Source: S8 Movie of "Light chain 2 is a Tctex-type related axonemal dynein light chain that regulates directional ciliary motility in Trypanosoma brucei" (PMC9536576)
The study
The authors use RNAi to lower the level of TbLC2, a putative dynein light chain, in procyclic-form T. brucei, and test what this does to growth, swimming and beating of the single cilium. Many experiments also knock down FLAM3, a protein of the zone attaching the cilium to the cell body, so that the cilium is mostly free, held only at its proximal end (its base), and its shape can be followed.

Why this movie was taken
It is an example of high-speed filming of ciliary beating in a FLAM3 and TbLC2 double-knockdown cell. Single panel, 60x transmitted light (the methods describe bright field, slightly defocused), no fluorescent marker. In the methods, cells are in a chamber about 5.7 µm deep, which keeps the cell body in the focal plane. Recorded at 200 frames per second, 250 µs exposure, about 3 s in all; played back at 45 frames per second. The clock is in seconds. Scale bar 10 µm.

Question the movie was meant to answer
How do bends form and travel along the cilium of this cell, in which direction and with what shape, and does this change during the recording?

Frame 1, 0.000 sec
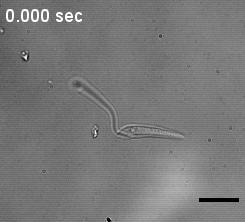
This *Trypanosoma brucei* cell swims with a single cilium, a 9+2 axoneme stiffened by a paraflagellar rod. Axonemal dyneins make neighbouring doublets slide, and the axoneme's structural constraints convert that sliding into bends. In normal trypanosomes, symmetric waves usually start at the tip and run to the base, pulling the cell forward cilium first; the cilium can also switch to asymmetric base-to-tip beats that reorient the cell. TbLC2 is a putative dynein light chain. In other trypanosome studies, losing outer-arm components impaired tip-to-base beating, so the question is which beat survives TbLC2 depletion.

FLAM3 depletion has freed the cilium here: about 17 µm of it stands clear of a body of similar length and joins it only at one end, probably the anterior. The opposite end tapers to a point. Unconstrained by lateral attachment, the shaft bends sharply at its base, curves the opposite way about 5 µm further out, then runs nearly straight. Curvature is therefore concentrated proximally, with no regular wave train along the shaft. The blurred tip probably lies outside the focal plane, so distal curvature may be underestimated. One frame cannot show whether these bends are travelling, or which way, or whether they are a held posture.

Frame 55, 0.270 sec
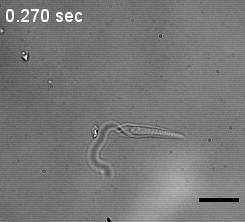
Bends start at the base and travel to the tip, so this is a base-to-tip beat, not a held posture. The reverse bend about 5 µm out ran to near the tip within 0.045 s and was gone by 0.090 s. The sharp basal bend lingered while the shaft swung back over the body, then moved out as a tight hairpin, about 5 µm from the base at 0.135 s and 9 µm at 0.180 s, reaching the tip as a small hook by 0.225 s. It travelled at roughly 100 µm/s or more.

Behind it the axoneme bent the opposite way in a broader arc, whose curvature had spread distally by 0.270 s. Dynein activity has therefore probably switched to the opposing doublets, yet the two half-beats differ in curvature. That asymmetry resembles the normal reorienting beat, suggesting that the machinery for it still works after TbLC2 depletion. No tip-initiated wave appears. The body barely moves, perhaps because it is held by the surface.

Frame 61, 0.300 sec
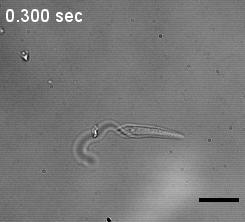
The base-to-tip beat continues: the single broad arc is being divided by an opposite bend that emerges about 7 µm from the base. At 0.270 s the shaft ran almost straight from the basal arch into the distal curve; by 0.300 s it turns back there, giving an S-shape that carries the tip about 5 µm sideways. Beyond it, the distal curve tightens into a C but hardly travels, staying 13–14 µm out, while the remnant of the earlier hairpin fades at the tip.

Dyneins on opposing doublets are probably becoming dominant at different positions along the axoneme, although elastic recoil could contribute. The new bend grows in place, well beyond the basal arch, so it is not simply that arch moving outward. The cilium passes the fixed particle without displacing it or stalling, which argues against the particle causing the bend. Still no wave starts at the tip.

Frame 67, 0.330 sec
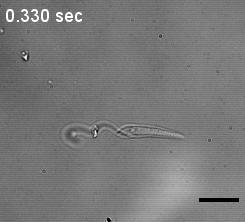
The base-to-tip beat now carries three alternating bends at once: the basal arch, the strengthened reverse bend and a distal hook. As the reverse bend grows, it rotates the outer shaft away from its folded position and nearly into line with the body axis. The tip sweeps about 8 µm in 0.030 s, although the distal bend stays about 14 µm along the shaft. Nearly all of this sweep is therefore leverage from a bend nearer the base rather than wave travel.

The basal arch, nearly still before, has moved outward by about 1 µm, with the reverse bend ahead of it. Dynein activity probably alternates between opposing doublet sets along the axoneme, with the proximal zones now starting to move distally. The hook remains tighter than the reverse bend, so the beat is still asymmetric, although distal defocus blurs the hook's true curvature. No bend starts at the tip, and the body stays put.

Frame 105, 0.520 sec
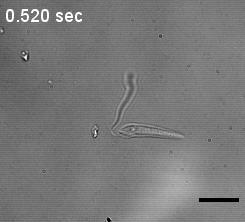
The cilium finishes one base-to-tip beat and sets up the next. The basal arch becomes a travelling bend, about 6 µm out at 0.360 s, 8 µm at 0.395 s and 13 µm at 0.425 s, then a tip hook at 0.455 s, gone by 0.490 s. That is roughly 110 µm/s, close to the earlier hairpin.

Behind it, an opposite bend sharpens at the base, raising the straightened shaft perpendicular to the body and then tilting it back over it. This bend stays within about 2 µm of the body, so it forms in place before propagating, probably as dyneins on one doublet set build up sliding near the anchored base. The sequence repeats that of 0.000–0.090 s, suggesting a cycle of about 0.4 s (2–3 Hz), far slower than the normal tip-to-base beat (near 20 Hz in other work).

A shallow distal bend at 0.520 s curves against the swing; viscous drag could cause it, though a weak tip-initiated bend is not excluded.

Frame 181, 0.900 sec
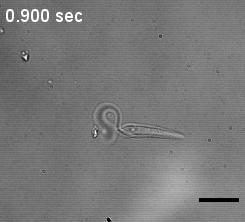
The cilium starts another base-to-tip beat, again with asymmetric bends. The basal bend held at 0.520 s becomes a hairpin about 4 µm out at 0.585 s and 8 µm at 0.645 s, then a tip hook by 0.710 s. It leaves the base slowly and speeds up distally, perhaps because less shaft remains to drag through the fluid. At 0.645 s the folded outer shaft crosses the proximal part, so the beat must be partly three-dimensional.

A broad opposite arc follows and is again divided by a reverse bend (0.775 s). The basal arch then moves out, about 4–5 µm along at 0.835 s and 8 µm at 0.900 s, curling the cilium into a loop as a new opposing bend forms at the base. Matching phases now recur after about 0.5 s, so the rhythm is nearer 2 Hz and may have slowed.

The shallow distal bend at 0.520 s had straightened by 0.585 s with no visible base-directed wave, favouring drag over tip initiation.

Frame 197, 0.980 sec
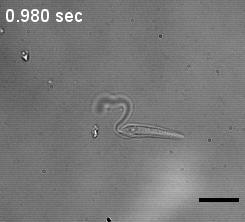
The base-to-tip beat falters: the travelling bend stalls partway along the cilium. Its crest, about 8 µm out at 0.900 s, is still 7–8 µm out at 0.980 s, whereas the matching bend earlier went from 8 to 13 µm in 0.030 s. The loop instead opens into a hairpin by 0.925 s. The basal bend sharpens, again in place, tilting the proximal shaft back over the body.

By 0.940 s the previously near-straight outer shaft has gained a shallow reverse bend about 4 µm beyond the crest and a hook near the tip. Neither clearly travels afterwards, as the tip's fast swing away from the base slows. Opposing dyneins may be active in the distal axoneme, making this the best candidate yet for tip-initiated bending, though no base-directed wave is visible. Drag on the swinging tip could shape it too; brief contact with the particle is possible, but the curvature persists after the tip clears it.

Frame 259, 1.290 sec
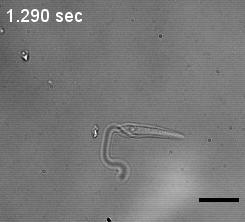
The cilium recovers and completes another base-to-tip beat. The stalled bend starts outward again, from about 8.5 µm at 0.990 s to 11 µm at 1.050 s, and leaves the tip by about 1.085 s. The distal reverse bend seen at 0.980 s runs out ahead of it, without any base-directed wave. The earlier stall was therefore a delay, not a change of beat mode.

The sharpened basal bend then propagates as a hairpin, about 5 µm out at 1.135 s, a self-crossing loop 9–10 µm out at 1.185 s, and a tip hook by 1.240 s. That averages roughly 110–120 µm/s, like the first hairpin. The crossing again means the bend leaves one plane. Matching hairpins recur after about 0.5 s, so the rhythm remains near 2 Hz.

Behind it, the opposing dynein set probably drives the broad arc, which by 1.290 s has resolved into a held basal arch and a tighter distal bend. That distal bend, instead of staying put or moving out as in the two earlier cycles, creeps about 1 µm toward the base between 1.260 and 1.290 s, and the opposite hook near the tip persists instead of leaving. This is the first base-directed movement, small but consistent with activity shifting to the distal axoneme.

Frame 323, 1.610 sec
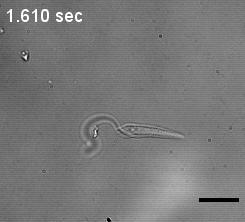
The cilium reverses its beat: bends now start near the tip and run toward the base. The distal bend left by the previous beat moves in from about 11 to 7.5 µm between 1.290 and 1.340 s, and new bends of alternating sign follow it from the tip, each covering the outer two-thirds at roughly 105–130 µm/s. They recur at about 14 Hz, with nearly zero average curvature there, so this resembles the symmetric tip-to-base beat that normally drives trypanosomatids forward. Opposing dynein sets are probably alternating from a distal start. TbLC2 depletion has not abolished this mode in this cell.

The proximal few micrometres behave differently. Until about 1.50 s the basal arch is held and the incoming bends fade about 5–7 µm from the base. A stronger bend then reaches the base and erases the arch by about 1.53 s.

Travel turns round almost at once. The next tip-born bend comes in to about 7.5 µm by 1.565 s, stops, and moves back out to 11–12 µm by 1.610 s; the opposite bend beyond it also turns, at about 13.5 µm. An existing bend can therefore reverse along the shaft. The shaft overlaps the particle at this moment, so contact could contribute.

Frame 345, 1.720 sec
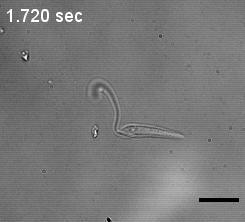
Base-to-tip beating has resumed, but this half-beat travels unevenly. The broad arc's crest tightens into a hairpin while staying about 12 µm along the cilium between 1.610 and 1.690 s, then advances about 2 µm by 1.710 s and is near the tip soon after. The matching bend went from 8 to 13 µm in 0.030 s in an earlier cycle but stalled in another, so the timing of this half-beat is variable. Here the crest is a bend that had come in from the tip and turned back. Drag on the folded outer shaft, or slow build-up of opposing dynein activity behind the bend, could hold it back.

Meanwhile the opposite basal bend sharpens in place, raising the proximal shaft from oblique to just past perpendicular to the body. With the unfolding, this lifts the tip about 13 µm; the body stays still. The opposite tip hook straightens by about 1.700 s without a base-directed wave, so the tip-to-base beat has stopped and bends again arise at the base.

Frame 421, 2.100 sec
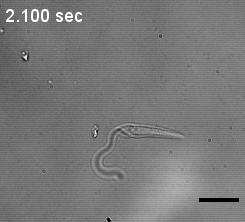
The cilium completes one more base-to-tip beat and then reverses to beating from the tip. The delayed distal hairpin leaves by 1.785 s. The basal bend then propagates, about 5 µm out at 1.850 s, 11–12 µm at 1.910 s and 15 µm at 1.930 s, curling into a tip hook. That is roughly 120 µm/s, close to earlier hairpins. Matching shapes last occurred about 0.7 s earlier, not 0.5 s, so the tip-to-base episode postponed the launch of this bend and barely altered its propagation.

The arch behind it is then held at the base while the tip hook lingers, as before the first reversal. From about 2.00 s, base-directed bends appear. A weak reverse bend moves in from about 11 to 6–7 µm by 2.030 s. A stronger distal C follows, from 13–14 µm at 2.010 s to 6 µm at 2.070 s, where it merges with the arch. The next opposite bend runs from 15 to 5 µm between 2.050 and 2.100 s, at roughly 200 µm/s, and flattens the arch as it reaches the proximal shaft. The C seen at 2.100 s is therefore a new bend from the tip, one cycle later. Opposing dyneins are probably being activated in alternation from the distal end. The body stays still.

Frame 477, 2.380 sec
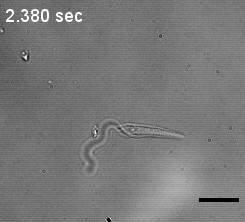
The cilium sustains the tip-to-base beat, then turns it round. Bends of alternating sign keep entering from the tip and run inward at roughly 115–180 µm/s, at about 14 Hz. Their curvature averages close to zero in the outer two-thirds, so this is a second episode of the nearly symmetric beat, like that after 1.29 s. In other trypanosomatids such a beat depends strongly on outer dynein arms (PMC12637542), so this cell probably retains enough outer-arm function for it.

Base and distal shaft interact. About 2.11 s an opposite bend reaches the proximal shaft and nearly abolishes the arch; a tip-born bend arriving by 2.150 s rebuilds it. The shaft crosses the particle then without the train stopping. Afterwards the arch is held again while incoming bends fade about 6 µm from the base.

Between about 2.28 and 2.30 s travel stops and reverses along the whole outer shaft, away from the particle, so contact is not needed. Bends then at about 6, 8.5 and 12 µm all move outward, at roughly 50 µm/s, and the outermost runs off the tip by about 2.375 s. By 2.380 s the basal arch has risen and starts to follow. The switch therefore redirects existing bends rather than only changing where new ones start; the body stays still.

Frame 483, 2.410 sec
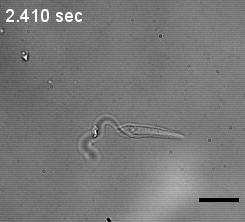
The cilium keeps sending its alternating bends base to tip, having turned from tip-to-base about 0.1 s earlier, and the basal arch now moves out behind them. The arch crest shifts from about 4 to nearly 6 µm along the cilium and rises by about 1 µm. The reverse bend beyond it advances from about 8 to 9.5 µm, the distal C moves about 0.5 µm, and the slight opposite hook at the tip runs off the end.

The bends travel at up to about 50 µm/s, less than half the speed of the earlier hairpins, perhaps because dyneins are still building sliding in the arch. As the arch grows and the C tightens, the tip is drawn back about 3–4 µm, though tip defocus makes distal lengths approximate. The shaft now overlaps the particle without visibly stalling.

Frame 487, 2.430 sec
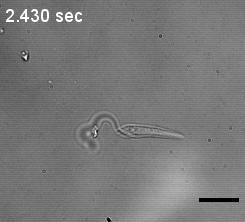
The cilium is preparing another base-to-tip beat: the basal arch keeps moving out while a bend of opposite sense builds behind it at the attachment. The most proximal shaft steepens steadily, from about 45° to nearly 70° relative to the body axis, and the arch tilts with it. Its crest rises about 1 µm and lies about 1 µm further along the cilium. Dyneins on the opposing doublet set are probably starting to dominate sliding next to the anchored base, as in earlier cycles when a new bend formed there behind the outgoing arch.

The outer shaft moves mostly by leverage: the distal C and tip are carried about 2 µm sideways, while the bends advance only about 1 µm or less along the shaft. The reverse bend between arch and C becomes shallower. No new bend appears at the tip and nothing moves baseward, supporting the outward reading at 2.410 s, although distal blur could hide weak curvature. The shaft slides past the particle without catching.

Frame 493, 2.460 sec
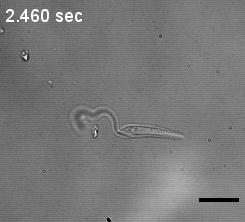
The cilium now carries four alternating bends as the next base-to-tip half-beat builds. The opposite bend at the base keeps sharpening in place, raising the proximal shaft to nearly perpendicular to the body. Further out, the reverse bend, shallow at 2.430 s, sharpens again about 10 µm along, so its flattening was temporary. Opposing dyneins are probably strengthening sliding at both sites, although recoil of the arch could contribute.

These two bends tilt the outer shaft the same way. The tip sweeps about 6 µm, while the arch crest and distal C advance only about 1 µm along the cilium and the C largely keeps its curvature. This is again mainly leverage, with bend travel near 30–40 µm/s, well below that of the hairpins. The arch and C are only about 7 µm apart, so the small-bend shape has not fully given way to a single large bend.

The reverse bend persists after the cilium clears the particle, so contact is not holding it. No new bend starts at the tip.

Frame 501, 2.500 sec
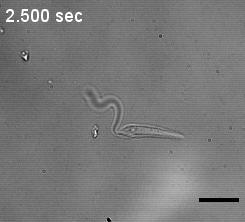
The base-to-tip beat advances, and all the distal bends move outward together. The distal C unrolls into a tip hook by about 2.480 s and is almost gone by 2.500 s, while the reverse bend moves from about 10 to 13 µm along and the arch crest from about 6.5 to 9 µm. Both travel at roughly 60 µm/s, speeding up but still slower than the hairpins. As the C vanishes from the tip, nothing moves baseward.

The opposite basal bend again sharpens in place and tilts the proximal shaft past perpendicular, over the body, probably because dyneins on one doublet set are building up sliding near the anchored base. The arch keeps its curvature rather than decaying, which suggests active bending more than passive recoil. Leverage from the base, together with loss of the C, lifts the tip about 9 µm; some apparent unrolling could reflect the blurred distal shaft returning toward focus.

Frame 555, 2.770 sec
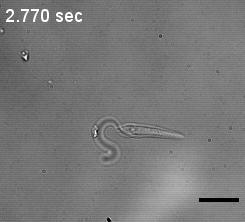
The cilium completes another base-to-tip beat at full speed, so the preceding tip-to-base episode postponed this beat without impairing its propagation. The arch speeds up from about 60 to nearly 130 µm/s, becoming a tip hook by 2.545 s and gone by 2.590 s. Meanwhile, the basal bend sharpens in place, probably as one dynein set builds up sliding, and folds the shaft over the body. It then travels as a hairpin, about 5 µm out at 2.635 s, a self-crossing loop 9–10 µm out at 2.680 s and a tip hook by 2.725 s, roughly 110 µm/s. Matching shapes last occurred about 0.8 s earlier.

Opposing dyneins probably form the arch behind it. By 2.770 s the distal hook stays about 15 µm out instead of leaving the tip, and the arch is held near the base. The same posture appeared around 1.290 and 2.000 s, each time as the cilium switched to beating from the tip. No base-directed wave has started yet, and the arch's overlap with the particle could help to shape the shaft.

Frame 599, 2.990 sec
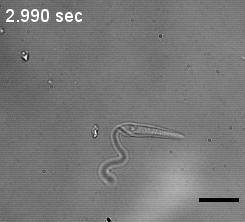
The cilium switches to the tip-to-base beat for a third time, now reaching the base itself. Until about 2.855 s it holds its posture: the basal arch stays about 4 µm out and the tip hook about 16 µm out, while only the bend between them strengthens. The hook then runs inward, from about 16 µm at 2.865 s to 4 µm at 2.930 s. The next bend, of opposite sign, follows from about 17 to 2.5 µm between 2.895 and 2.970 s. Both travel at roughly 200 µm/s. A third enters behind them and slows to about 9 µm out by 2.990 s.

These arrivals explain the changes near the base: the first bend wipes out the held arch around 2.920 s, and the second re-forms it about 0.04 s later. The bends are nearly symmetric and recur at about 14 Hz, like those of the two earlier episodes, much faster than the roughly 2 Hz large-bend beat. Opposing dynein sets are probably alternating from the distal axoneme, and this time the sliding pattern spreads through the whole length instead of fading partway. The body stays still, so this beat produces no visible propulsion here, perhaps because the cell is stuck to the surface.

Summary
The single cilium bends when axonemal dyneins slide neighbouring doublets against each other. FLAM3 depletion leaves most of this cilium free, held at its base, and the body does not move throughout. The cilium alternates between two beats that travel in opposite directions. One is slow, asymmetric and base-to-tip: a sharp bend builds in place near the base, probably through one doublet set, then runs out as a hairpin at about 90–130 µm/s on average. A broader opposite arc follows, is divided by a reverse bend, and leaves too. Hairpins ran out around 0.14–0.23, 0.59–0.71, 1.14–1.24, 1.85–1.98 and 2.64–2.73 s, so intervals grew from about 0.5 to 0.8 s. One arc stalled at 0.90–0.98 s, then left. The other beat is tip-to-base, about 14 Hz and nearly symmetric in the outer two-thirds, with most bends moving at 105–200 µm/s. It ran at about 1.29–1.56 and 2.00–2.28 s, and again from about 2.86 s to the end. The first two episodes ended when bends already on the shaft stopped and moved back out.

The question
The movie answers it for this cell. Large bends form at the base and travel to the tip, with a tight hairpin in one half-beat and a broader arc in the other; 0.520–0.710 and 2.500–2.725 s show this best. Smaller, nearly symmetric bends form near the tip and travel to the base, as at 1.34–1.50, 2.05–2.28 and 2.86–2.99 s. The pattern therefore changes repeatedly: the first 1.25 s is all base-to-tip, and afterwards the modes alternate. In Leishmania, losing outer dynein arms reduces the tip-to-base beat (PMC12637542), but here that beat is not lost. One cell without a control cannot show whether TbLC2 loss raises the frequency of reversals, slows either beat or changes its shape.

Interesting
1. Reversal redirects existing bends. At about 1.565 and 2.29 s, bends partway along the shaft stopped and went back toward the tip, at about 90 and 50 µm/s. The switch is thus not only a change of initiation site. Confident about the turns, which were followed frame by frame; the first coincided with particle contact, the second did not. Test: trace curvature through many reversals in FLAM3-only and double-knockdown cells, and vary calcium or cAMP in reactivated cilia.

2. The proximal few micrometres may act as a separate domain. The basal arch was often held while tip-to-base bends faded about 6 µm out, yet stronger bends sometimes invaded and erased it (about 1.53, 2.11 and 2.92 s). Each tip-to-base episode followed a held arch and a lingering tip hook. Three episodes support the sequence; its cause is a guess. Trypanosomatid outer arms do differ between proximal and distal axoneme (PMC11971395). Test: map proximal and distal dynein and docking proteins and compare the arrest point.

3. The large beat is three-dimensional. Hairpins crossed their own shaft at 0.645, 1.185 and 2.680 s, and the outer shaft often defocused. Confident about the crossing, not about its origin. Test: holographic or multifocal tracking in shallow and deep chambers, to separate intrinsic twist from wall effects.

